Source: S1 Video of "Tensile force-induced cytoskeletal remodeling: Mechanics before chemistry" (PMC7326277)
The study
The authors pull on live vascular smooth muscle cells, isolated from rat cremaster arterioles, with an atomic force microscope (AFM) probe while imaging actin, and compare this with computer simulations of actin networks under tension.

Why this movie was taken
It is the experimental recording of a cell under pulling. The cell expresses mRFP1-actin-7 (red, labels actin). A 2 µm fibronectin-coated glass bead on the AFM probe rests on the top surface of the cell for 20 min, then is moved upward (along z, towards the viewer or away from the dish) in steps every 3-5 min, with forces rising from 0.2-0.4 nN to about 0.5 and about 1 nN. The probe is not labelled. Spinning-disk confocal stacks (20 planes, 0.25 µm apart) were taken after each force application. Single panel, 11 frames; no clock or scale bar is visible in the frames seen, and whether each frame is a projection or a single plane is not stated.

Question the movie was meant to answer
Does the actin cytoskeleton of a live cell change during upward pulling, and if so how, where and when?

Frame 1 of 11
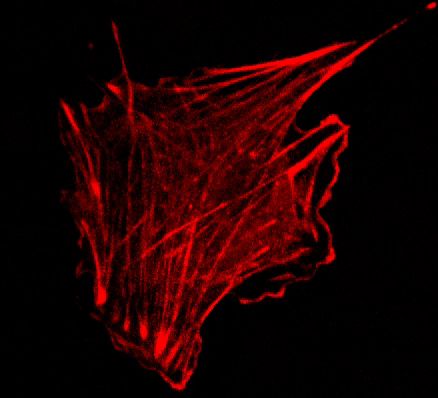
This vascular smooth muscle cell, which in the arteriole wall would contract to set vessel diameter, is spread on the dish and holding itself under tension. In such cells, myosin II pulls on bundled actin (stress fibers), and integrin adhesions carry that pull to the matrix. mRFP1-actin shows bundles crossing the body and converging on the cell's corners. At the corner opposite the long tapered process, several end in thick, actin-rich tips, probably at focal adhesions, though no adhesion marker is present. The inward-curved edges between anchored corners, lined by bundles, fit a contractile cell pulling on fixed points. The thin strand beyond the tapered process is probably a retraction fiber.

Not all the actin is bundled: a diffuse, finer signal fills the body, and a wavy actin-rich rim on one side suggests a ruffling or protruding margin, which a single frame cannot settle.

The fibronectin bead should engage integrins on the upper surface, so lifting it loads the actin network from above, against the bundles' mostly in-plane tension. The bead is unlabelled and no local actin accumulation clearly marks it. This frame serves as the reference; whether pulling has already begun is not shown. The fibers could hold, realign, thin or disassemble, near the bead or far away.

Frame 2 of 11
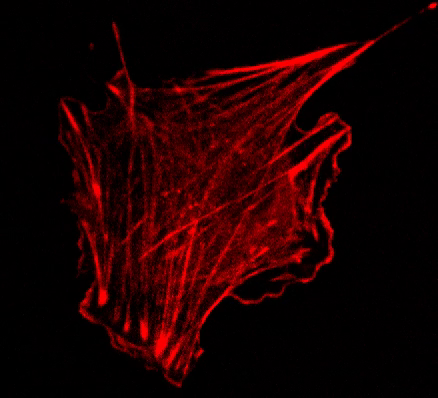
The cell keeps its load-bearing stress fibers in place while rebuilding the actin at its edge. The bundles running to the tapered process, the long diagonal bundle and the thick tips at the opposite corner keep nearly the same positions and ends. Their adhesions have therefore probably held, with no obvious collapse or realignment of bundles.

The margin behaves differently. The wavy rim has changed contour, pulling in along one stretch beside the short, thick bundle and filling out into a more continuous arc below. A new actin-rimmed lobe has spread past a bundle end at the lower left corner, while the bottom corner has narrowed. This settles the earlier question: the rim is a dynamic, ruffling margin, probably driven by branched-actin assembly, as in other spreading cells.

Small actin puncta in the body have also shifted, from turnover or a change in focal plane. With no force label, none of this can be tied to pulling; edge ruffling also occurs spontaneously.

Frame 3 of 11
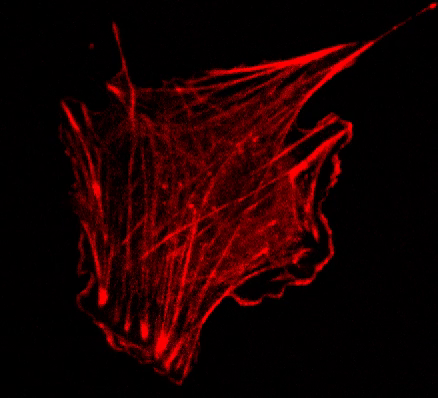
The cell keeps its main tension-bearing framework while its actin turns over mostly at the edge and in the finer network. The bundles of the tapered process, the long diagonal bundle and the thick-tipped fibers at the opposite corner still end in the same places, so their anchors have probably held through a second interval.

Beside the short, thick bundle, the thin continuous rim has become a thicker, slightly advanced actin segment with faint gaps on either side. This fits a local ruffle, where new actin assembles in one patch while neighbouring stretches thin or lift out of focus. The arc below has barely moved, so the margin is remodelling in patches. Just behind it, a side bundle now looks more continuous, perhaps as short filaments align and join under myosin tension.

Puncta and a curved fiber stand out more in the central body, but a slight focal shift could reveal them too. No focused change marks the bead's pull.

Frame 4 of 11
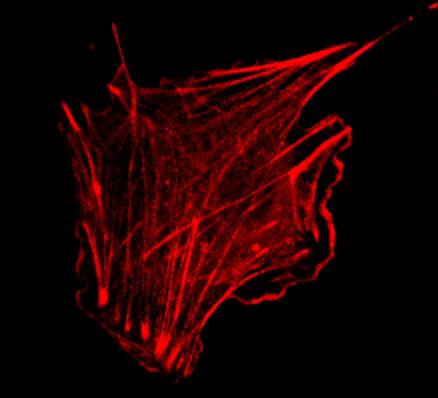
The cell renews actin at its margin and reorganizes a few internal bundle ends, while its main stress fibers stay anchored. Beside the short, thick bundle, the patch of rim has rejoined its neighbours into one continuous, wavy band, so the earlier gaps were short-lived, as expected if ruffles assemble, lift and settle. At the bottom corner, the narrow tip has faded while a small lobe has spread on the side facing the rim, so loss and protrusion proceed close together.

Inside, the upper end of a steep bundle has lost its thin extension and now ends in a denser spot where it crosses the long diagonal bundle. The bundle may have shortened and joined its neighbour through crosslinkers or myosin, though crossing at different depths could look similar. Near the arc, a short, curved actin segment has become a straighter streak, probably by alignment under tension. Pulling could contribute, but without the bead position or force timing these changes cannot be separated from ordinary turnover.

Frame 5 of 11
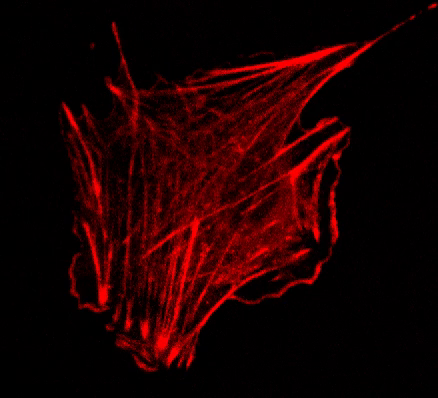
The cell is redistributing protrusion around its edge while its anchored fibers keep carrying tension. Beside the short, thick bundle, the rim's inward notch has pushed out and straightened into a thick actin segment, while the rim above has thinned and drawn in slightly. This fits local actin assembly, probably Arp2/3-driven, next to a stretch that is disassembling or retracting. At the lower left, a new actin-rimmed lobe surrounds a thick bundle end, but the lobe at the bottom corner has withdrawn, exposing separate fiber tips.

The steep bundle still ends at the diagonal fiber and looks thicker, which strengthens the idea of a lasting junction, perhaps reinforced by filament recruitment. The side bundle has thickened too, though its upper link has faded, so not every connection is strengthening. A round punctum nearby has disappeared, leaving short streaks. Reinforcement under load is possible, but focus or ordinary turnover could also account for these changes.

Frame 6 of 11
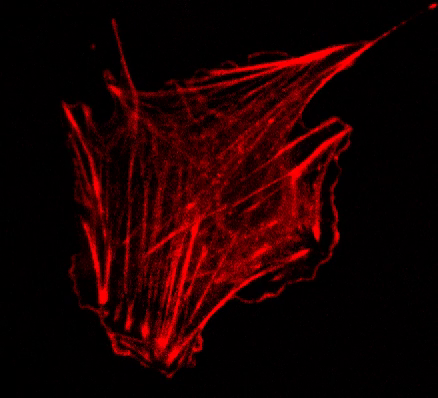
The cell moves its edge assembly to new sites while the anchored bundles keep their positions. Beside the short, thick bundle, the dense rim segment has thinned to a fine line and drawn in slightly along its upper part, so that burst of actin assembly was short-lived. At the bottom corner, thin actin-rimmed lobes now surround fiber tips that were exposed before, and small looped ruffles line the upper edge toward the tapered process. Protrusion thus restarts where the edge had just withdrawn, probably by branched assembly.

Inside, the steep bundle still meets the long diagonal fiber, but that fiber looks fainter and patchy just beyond the junction, and a compact actin spot has appeared beside it. Filaments may be leaving the fiber there, or part of it may have shifted in depth. The side bundle's upper link is visible again, so its earlier fading was not a lasting break. These central changes could reflect upward load, but without the bead's position that remains a guess.

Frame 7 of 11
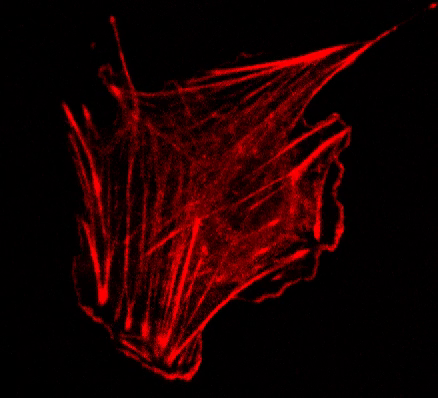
The cell splits its ruffling margin into separately behaving stretches while the bundle tips stay put. Between the tips of the side bundle and the bundle lining the concave edge, the once smooth rim has pulled in sharply to the bundle ends, leaving a step. Just above it, the rim has thickened and bulged outward. Probably the membrane retracted where its actin support failed, perhaps held by adhesions at those tips, while branched assembly continued next door. At the bottom corner, the small lobes have merged into one thick, continuous actin rim around the fiber tips, so the protrusion restarted earlier has grown. The looped ruffles toward the tapered process have mostly gone. The thin process at the far corner has lengthened in this interval and the last, after staying still before.

Inside, the compact spot above the steep bundle's junction has spread into a diffuse patch. The diagonal fiber has weakened sharply partway beyond the junction, as has the mesh around it, though its far part still reaches the thick bundle. Filaments are probably leaving that stretch, while a depth shift is possible; a link to pulling remains unproven.

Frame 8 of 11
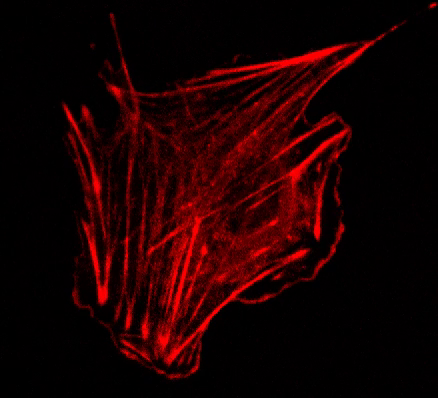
The cell refills the retracted stretch of its margin within one interval, so the sharp step between the side bundle and the concave-edge bundle was a brief collapse, not a lasting loss. The actin rim now sweeps past both bundle tips as one smooth arc. The tips have not moved, so the membrane probably advanced by new branched assembly while the adhesions held. Just above, the thick bulging rim has thinned and become broken beside the side bundle, and the rim around the bottom corner is thinner too. Assembly has again shifted from one stretch to another.

Inside, the steep bundle still meets the diagonal fiber with little change, while the diagonal's weak stretch beyond the junction has dimmed further. The mesh just below that stretch is also thinner, and the short fiber descending from the thick bundle's inner end has lost much of its lower half. Mesh nearer the concave edge barely dims, so a general loss of label or focus does not explain it well; probably filaments are being lost locally. The bundle tips stay anchored, and nothing here identifies a response to the bead.

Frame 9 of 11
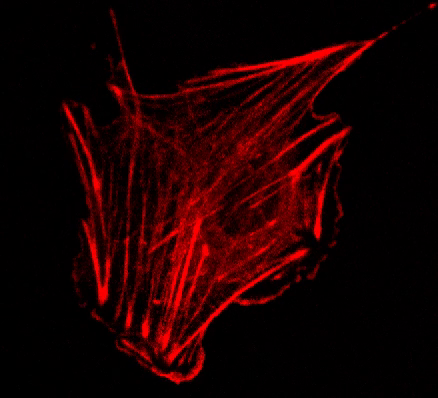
The cell loses its newly refilled margin again, so the recovery in the last interval did not last. Between the tips of the side bundle and the concave-edge bundle, the smooth actin rim has broken into short, partly drawn-in pieces. Both bundle tips stay put, so the branched network is probably disassembling or ruffling out of focus while the adhesions hold. The thin rim around the neighbouring corner bundles has also withdrawn to their ends and the lower-left lobe has faded, whereas the bottom corner has thickened its rim and bulged outward.

Inside, the diagonal fiber's weak stretch has almost vanished, leaving a short stub at the junction and a separate far part attached to the thick bundle. Actin is gathering elsewhere: the shorter fiber beside the steep bundle now runs unbroken into its thick upper tip, and a faint fiber has become visible from the patch above the junction toward the tapered process. Load could be shifting between fibers, but filament exchange or a depth change fits equally well, and nothing ties this to the bead.

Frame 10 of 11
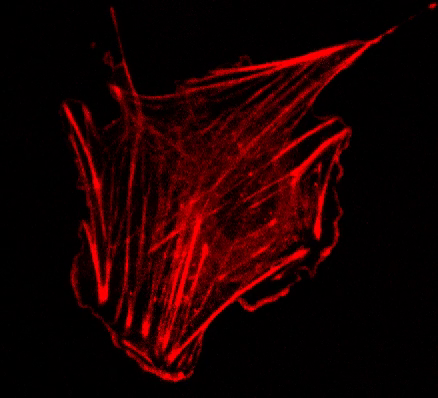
The cell rebuilds the margin it had just lost, while the anchored stress fibers again hold their ends. Beside the side bundle, the broken rim pieces have rejoined into a nearly continuous band with a dense actin spot just outside the tips of the side and concave-edge bundles. Below the concave-edge bundle, the arc has thickened and pushed out into an angular lobe, but a notch still separates it from its neighbour. A thin actin rim again encloses the lower-left lobe, while the bottom corner's outward bulge has drawn back to its fiber tips. Branched assembly has probably restarted at some sites as others retracted, as in earlier intervals.

Inside, actin keeps gathering where the central bundles meet. The patch above the steep bundle's junction is about a tenth brighter, and the fiber leading from it toward the tapered process is clearer, while the fine mesh between the bundles holds steady. Local recruitment or alignment of filaments would fit this better than a general change in brightness, though a small local depth shift remains possible. Neither the mesh nor the bundles can be tied to the bead.

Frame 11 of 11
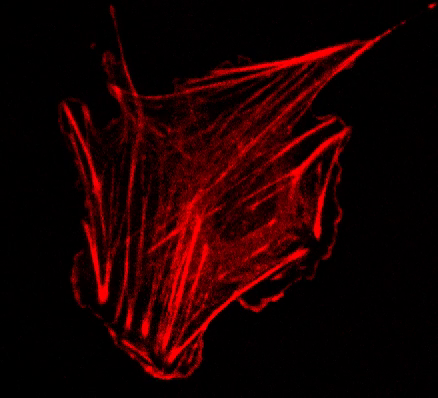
The cell ends the recording with its stress fibers still anchored and its margin still turning over. The dense actin spot near the side bundle's tip has dispersed into a thin rim, and the lobe below the concave-edge bundle has partly drawn in behind a thick front. Meanwhile thin rims again enclose the upper-left corner bundles, and the bottom corner has filled out on one side, probably by new branched assembly.

Inside, the diffuse patch above the steep bundle's junction has resolved into a clear fiber. It comes down from the bundles of the tapered process, bends, crosses the diagonal fiber and joins the set of steep bundles. Filaments may be aligning under tension there, though a focal shift could also sharpen them. The diagonal's gap beyond the junction stays open, and the mesh around it stays thin, so that loss has lasted for several intervals.

Across the movie, most peripheral anchors persist while edge and central actin remodel. Pulling may contribute, but without bead position, force timing or an unpulled control, these frames cannot show it.

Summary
This vascular smooth muscle cell stays anchored by actin bundles, which in such cells carry myosin-generated tension to integrin adhesions. Without a clock, I use frame numbers; one stack per 3-5 min step would make the recording about 30-50 min.

Most bundle tips at the corners held throughout. The margin cycled: the side rim thickened and thinned (frames 3-6), collapsed and refilled (7-8), then broke and rejoined (9-11), probably through branched-actin assembly and loss.

Comparing distant frames reveals slower central remodelling. The steep bundle met the diagonal fiber from frame 1, reached briefly past it in frame 3, and thickened at the junction by frames 4-5. A long fiber farther toward the concave edge lost its upper reach and faded, while a shorter fiber between it and the steep bundle gained a thick tip. The diagonal fiber developed a gap beyond the junction after frame 5, nearly complete by frame 9. The mesh beside the gap fell to about 40% of its starting brightness. Actin gathered above the junction from frame 6, and by frame 11 a bent fiber joined the steep set to the tapered-process bundles.

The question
The movie answers partly. Actin clearly changes: the margin remodels in every interval, and central fibers are lost, thickened and redirected cumulatively (compare frames 1, 5, 7, 9 and 11), while most peripheral anchors hold. The framework is selectively reorganized, without general collapse. Bleaching or a whole-cell focus shift explains this poorly: overall brightness varied by only about 7%, and mesh near the concave edge kept its level. Local depth changes, or an organelle displacing the mesh, remain possible.

The movie does not show that pulling causes this. Frame 1 may not precede pulling, frames carry no force labels, the bead is invisible, and no unpulled cell is shown. Other work found that pulling on a fibronectin adhesion makes these cells contract locally (PMC3526782), so a response is plausible. In the study's simulations, filaments form a column below a rising probe, but without a probe they still contract into a cluster. Central convergence alone therefore cannot identify pulling.

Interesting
1. The central fibers develop a bent connection between two bundle directions (frames 6, 9, 11), as the diagonal fiber nearby loses its link. This may be a crosslinked, force-sharing node. I am fairly sure of the rearrangement, unsure of coupling. Laser-cutting one arm and measuring recoil in the other would test it, with α-actinin and myosin imaging.

2. The side bundle becomes longer and more continuous (frames 4-11). The concave-edge bundle straightens and brightens steadily (frames 1-10), its middle shifting outward by about 4% of the cell's width while its thick tip stays near the same place. The rim outside them keeps ruffling. In other cells, stress fibers under tension are maintained or thickened while slack ones disassemble (PMC4714978), so these bundles may be maturing independently of protrusion. Inhibiting myosin or Arp2/3 separately, with paxillin labelled, would test this.

3. A thin actin process at the corner opposite the bottom lobes stays still through frame 5, then advances in every interval to frame 11, by about 6% of the cell's width in all. It could be a growing filopodium or a fiber sliding outward. I am sure of the displacement, not the mechanism, and its late start cannot be matched to a force step without labels. Photobleached marks along its actin and a tip marker such as myosin X would separate these, in pulled and unpulled cells.

